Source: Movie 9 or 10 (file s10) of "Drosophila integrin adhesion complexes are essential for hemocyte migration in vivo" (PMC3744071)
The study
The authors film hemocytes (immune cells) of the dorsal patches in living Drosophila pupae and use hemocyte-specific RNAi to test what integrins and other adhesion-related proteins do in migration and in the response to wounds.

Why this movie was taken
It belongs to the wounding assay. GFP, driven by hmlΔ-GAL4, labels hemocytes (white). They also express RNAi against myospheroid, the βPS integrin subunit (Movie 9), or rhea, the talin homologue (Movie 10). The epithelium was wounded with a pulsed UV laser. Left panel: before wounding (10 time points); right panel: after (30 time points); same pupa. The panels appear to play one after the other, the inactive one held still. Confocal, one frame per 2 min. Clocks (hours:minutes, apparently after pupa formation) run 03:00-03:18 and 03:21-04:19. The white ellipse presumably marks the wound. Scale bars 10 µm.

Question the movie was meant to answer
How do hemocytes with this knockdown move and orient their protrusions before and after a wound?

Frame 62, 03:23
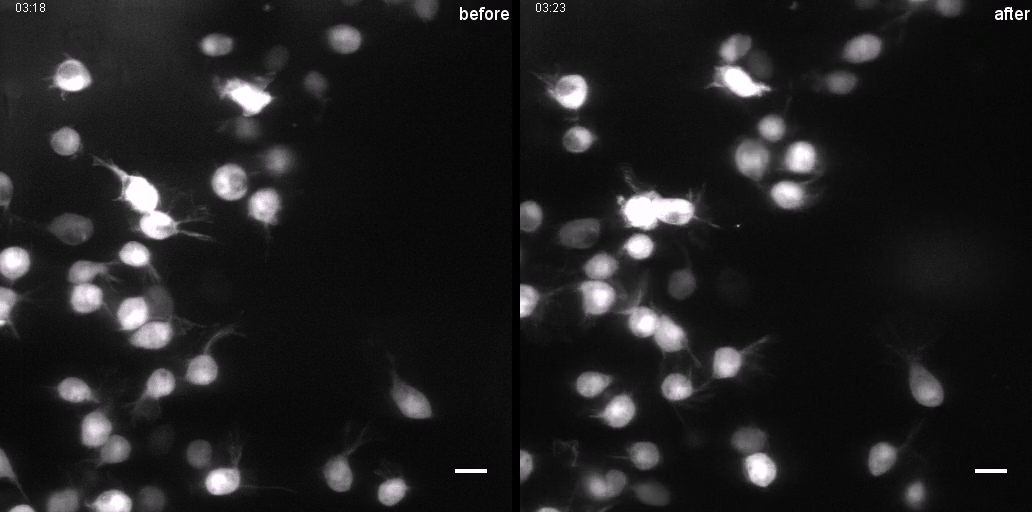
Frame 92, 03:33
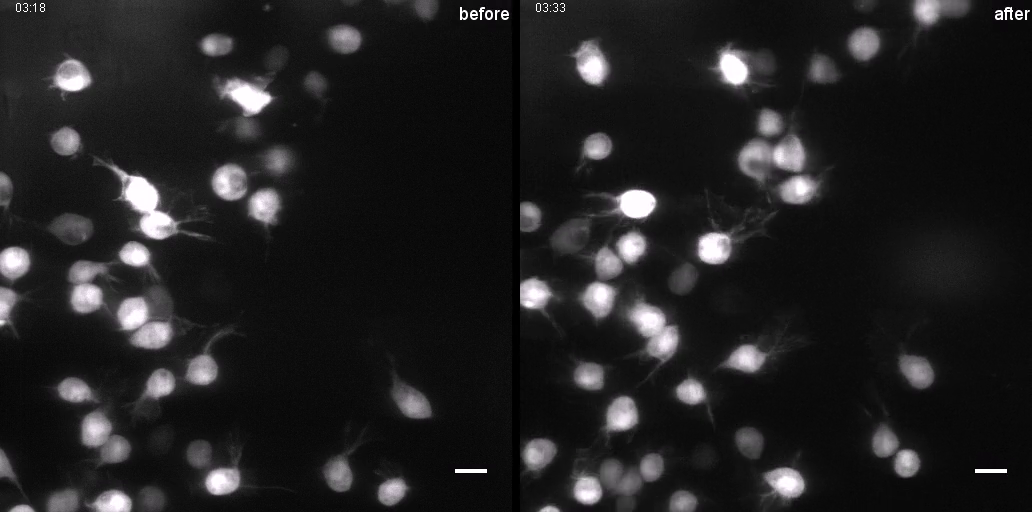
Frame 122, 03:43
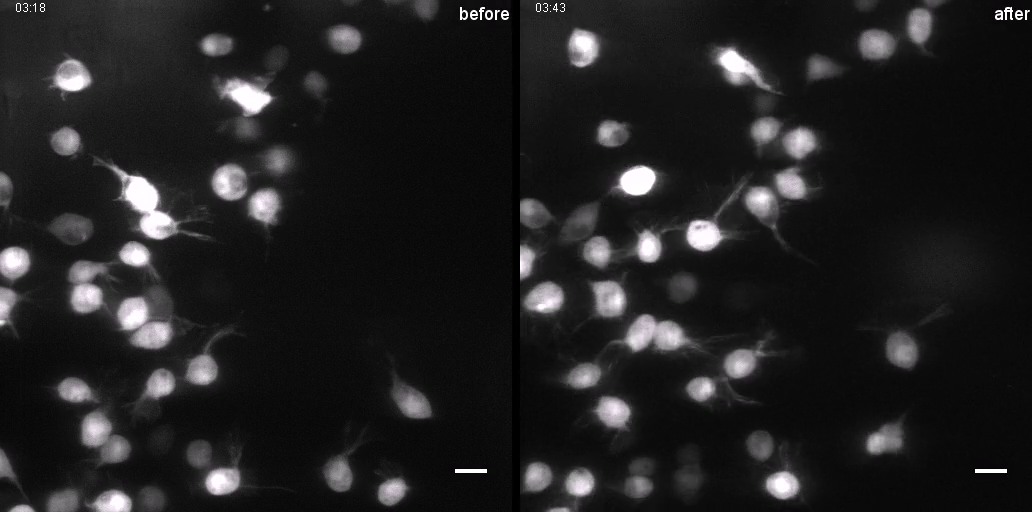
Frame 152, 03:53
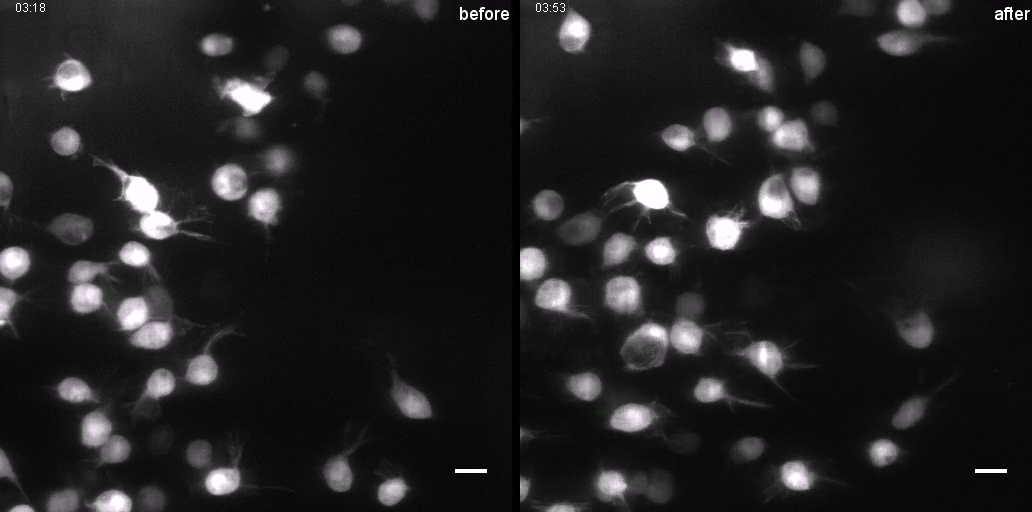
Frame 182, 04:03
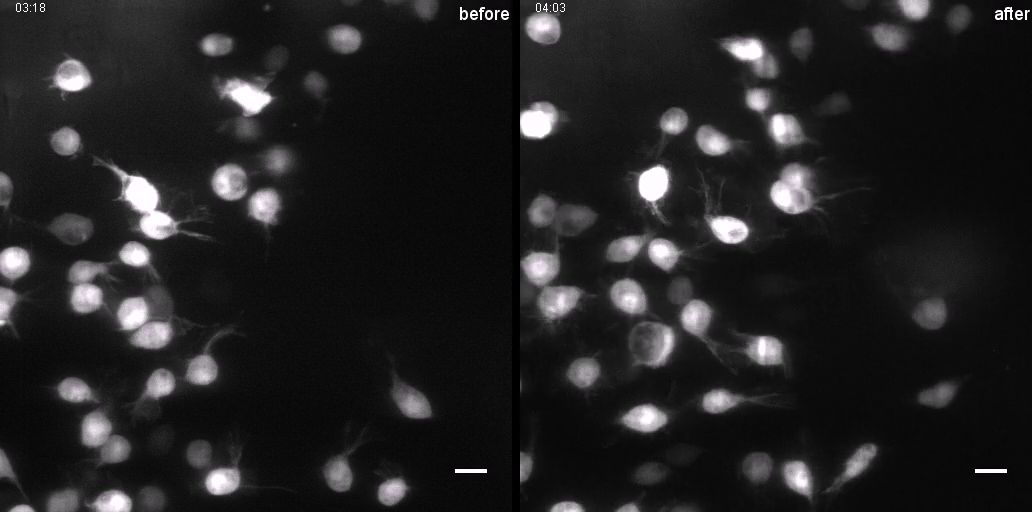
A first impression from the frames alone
The nearest hemocyte may steer toward the wound after about 20 minutes, when its process forks. Seen: before wounding and until about 03:41 this cell travels obliquely, drifting toward the patch side. At 03:43-03:45 it carries a long branch on the wound-facing side, as well as one pointing away. Afterwards its body turns by very roughly 60-70 degrees, and by 04:03 it reaches the edge of the wound glow at much the same speed. The notes stress that its heading predates the wound, but the last leg does not continue that heading. Inference: wound sensing may survive the knockdown and act slowly by selecting one of two branches, without raising speed. This would separate steering from speed. One cell cannot exclude a chance turn.

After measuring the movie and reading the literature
Slow immune cell bends its path toward wound
One of two isolated adhesion-impaired fly immune cells near a laser wound bends its path by about 70 degrees and stops at the wound, but its protrusion was forked before the turn, turns this large are common without a wound, and the paper already reports that such cells re-aim at wounds.

What cannot be shown comes first. There is no sham-irradiated pupa and I measured no control lag, so one cell cannot establish why it turned. My one population measure went against attraction: tracked cells within 60 um of the wound did not improve their heading here (45 to 49 degrees off, 22 windows) or in the four other wounded movies. It also missed the response in s9, where a cell visibly reaches the wound, so it is insensitive.

The lone hemocyte between patch and wound does change course: 1 of the 2 isolated cells there. Against the stationary glow its path points about 64 degrees left of the wound in the ten minutes before 03:41 and within about 8 degrees in the next ten, a bend of 71 degrees. Speed hardly changes (0.72, then 0.83 um/min) and it parks 10-12 um from the wound centre. The turn and the steady speed are real and are not drift.

The proposed mechanism fits less well. The process is forked or fanned at 03:06-03:08, before any wound, and at 03:21 is a wide V with one arm almost exactly on the wound; the cell still drifted left for 20 minutes. Nor is the other branch lost: a left process persists or regrows from 03:49 and becomes the longest while the body moves right. The body rounds up, so the path turns rather than a clear body axis.

Whether the wound caused the turn stays open. The cell was closing on the site at 0.67 um/min before wounding. Turns of at least 60 degrees are common: 8 of 14 windows in unwounded mys (val 20) RNAi and 28 of 49 here after wounding, though 1 of 4 in the unwounded control (rough tracks). The second isolated cell passes to the right. In favour, the new heading is sustained and ends at the wound, and in s11, probably talin knockdown, the nearest cell also re-aims over about 20 minutes, although it too had a wound-facing fan at 03:21. I put a wound contribution at about 0.5 and branch selection at about 0.15.

The general lesson is already the paper's: Fig. 3C shows protrusion angles shifting toward the wound in mys, rhea and fermitin 1 knockdown, and the text concludes that adhesion is needed for movement, not polarity. A review repeats it. Bias without changed persistence is known in wild-type hemocytes, and competition between split pseudopods is established theory in amoeboid cells. Only a one-cell time course is left as new. Hand-tracked isolated cells in control and knockdown pupae, with sham irradiation, would decide it.

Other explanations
1) Chance turn, about 0.4. FOR: turns of at least 60 deg between successive 10-min legs of at least 5 um: 28 of 49 overlapping windows (57%), 10 of 14 tracks, after wounding here; unwounded mys (val 20) in s5 8 of 14 windows, 6 of 8 tracks; unwounded mys (val 10) 8 of 8 windows, 4 tracks; unwounded control only 1 of 4 windows; before wounding here 9 of 23 windows on shorter 6-min legs. Authors' tracks drawn on s5 also bend and reverse. AGAINST: the new heading is sustained and ends at the wound; crowding, linking errors and the tracks drawn on s5 inflate these rates.
2) Drift or focus artefact, under 0.05: the glow stays put to a few px while the cell moves about 33 px sideways and 45 px up.
3) The lag is merely diffusion of attractant, under 0.1: 200 um2/min estimated in pupae (PMC4985561) gives about L squared/4D = 1.5-2 min over 36 um (inference; other stage and tissue).
4) Contact with other cells, low: no labelled cell touches it at the turn; unlabelled tissue cannot be excluded.

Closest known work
Nearest: PMC3744071 (opened), same experiment; population result that wound-directed polarity survives knockdown while speed falls. What is left as new is only a one-cell time course, with no demonstrated mechanism.
PMC4194352 (opened): review; loss of integrin complex components did not interfere with repolarization towards wounds, citing this paper and Comber et al. 2013 (not opened).
PMC4985561 (opened): wild-type hemocytes as a biased persistent walk; wounding changes bias but not persistence. No knockdown or branches.
PMC12088397 (opened): theory of pseudopods that split and compete, with a Dictyostelium example; same proposed mechanism, other cell type.
PMC2729408 (opening of abstract only): Dictyostelium steering by biased pseudopod direction and splitting.

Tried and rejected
Whole-frame registration for drift: follows moving cells (23 px apparent shift) while the glow is static.
Angular intensity profiles: agree with the pictures for the 03:21 and 03:43 forks but mix in the cell rear and at 03:23-03:37 a neighbour's process; only peaks visible by eye were used.
Automated tracking: recovered the target cell, but crowded cells, overlapping windows, few tracks and approximate wound centres make it a rough baseline. Mean heading error within 60 um, before to after a window: s10 45 to 49 (n=22), s9 14 to 58 (10), s11 76 to 90 (12), s12 21 to 48 (10), s13 43 to 42 deg (7). It shows no attraction even in s9 (control by file order), where a cell visibly reaches the wound by 03:29, so it is insensitive and counts only weakly against attraction. Pre-wound windows: s10 43 to 55 (n=4), s11 114 to 40 (3), s12 44 to 149 (1).
Not run: whether large turns end at the wound more often than at random points; hand-tracked lag in controls; sham irradiation (no such movie).

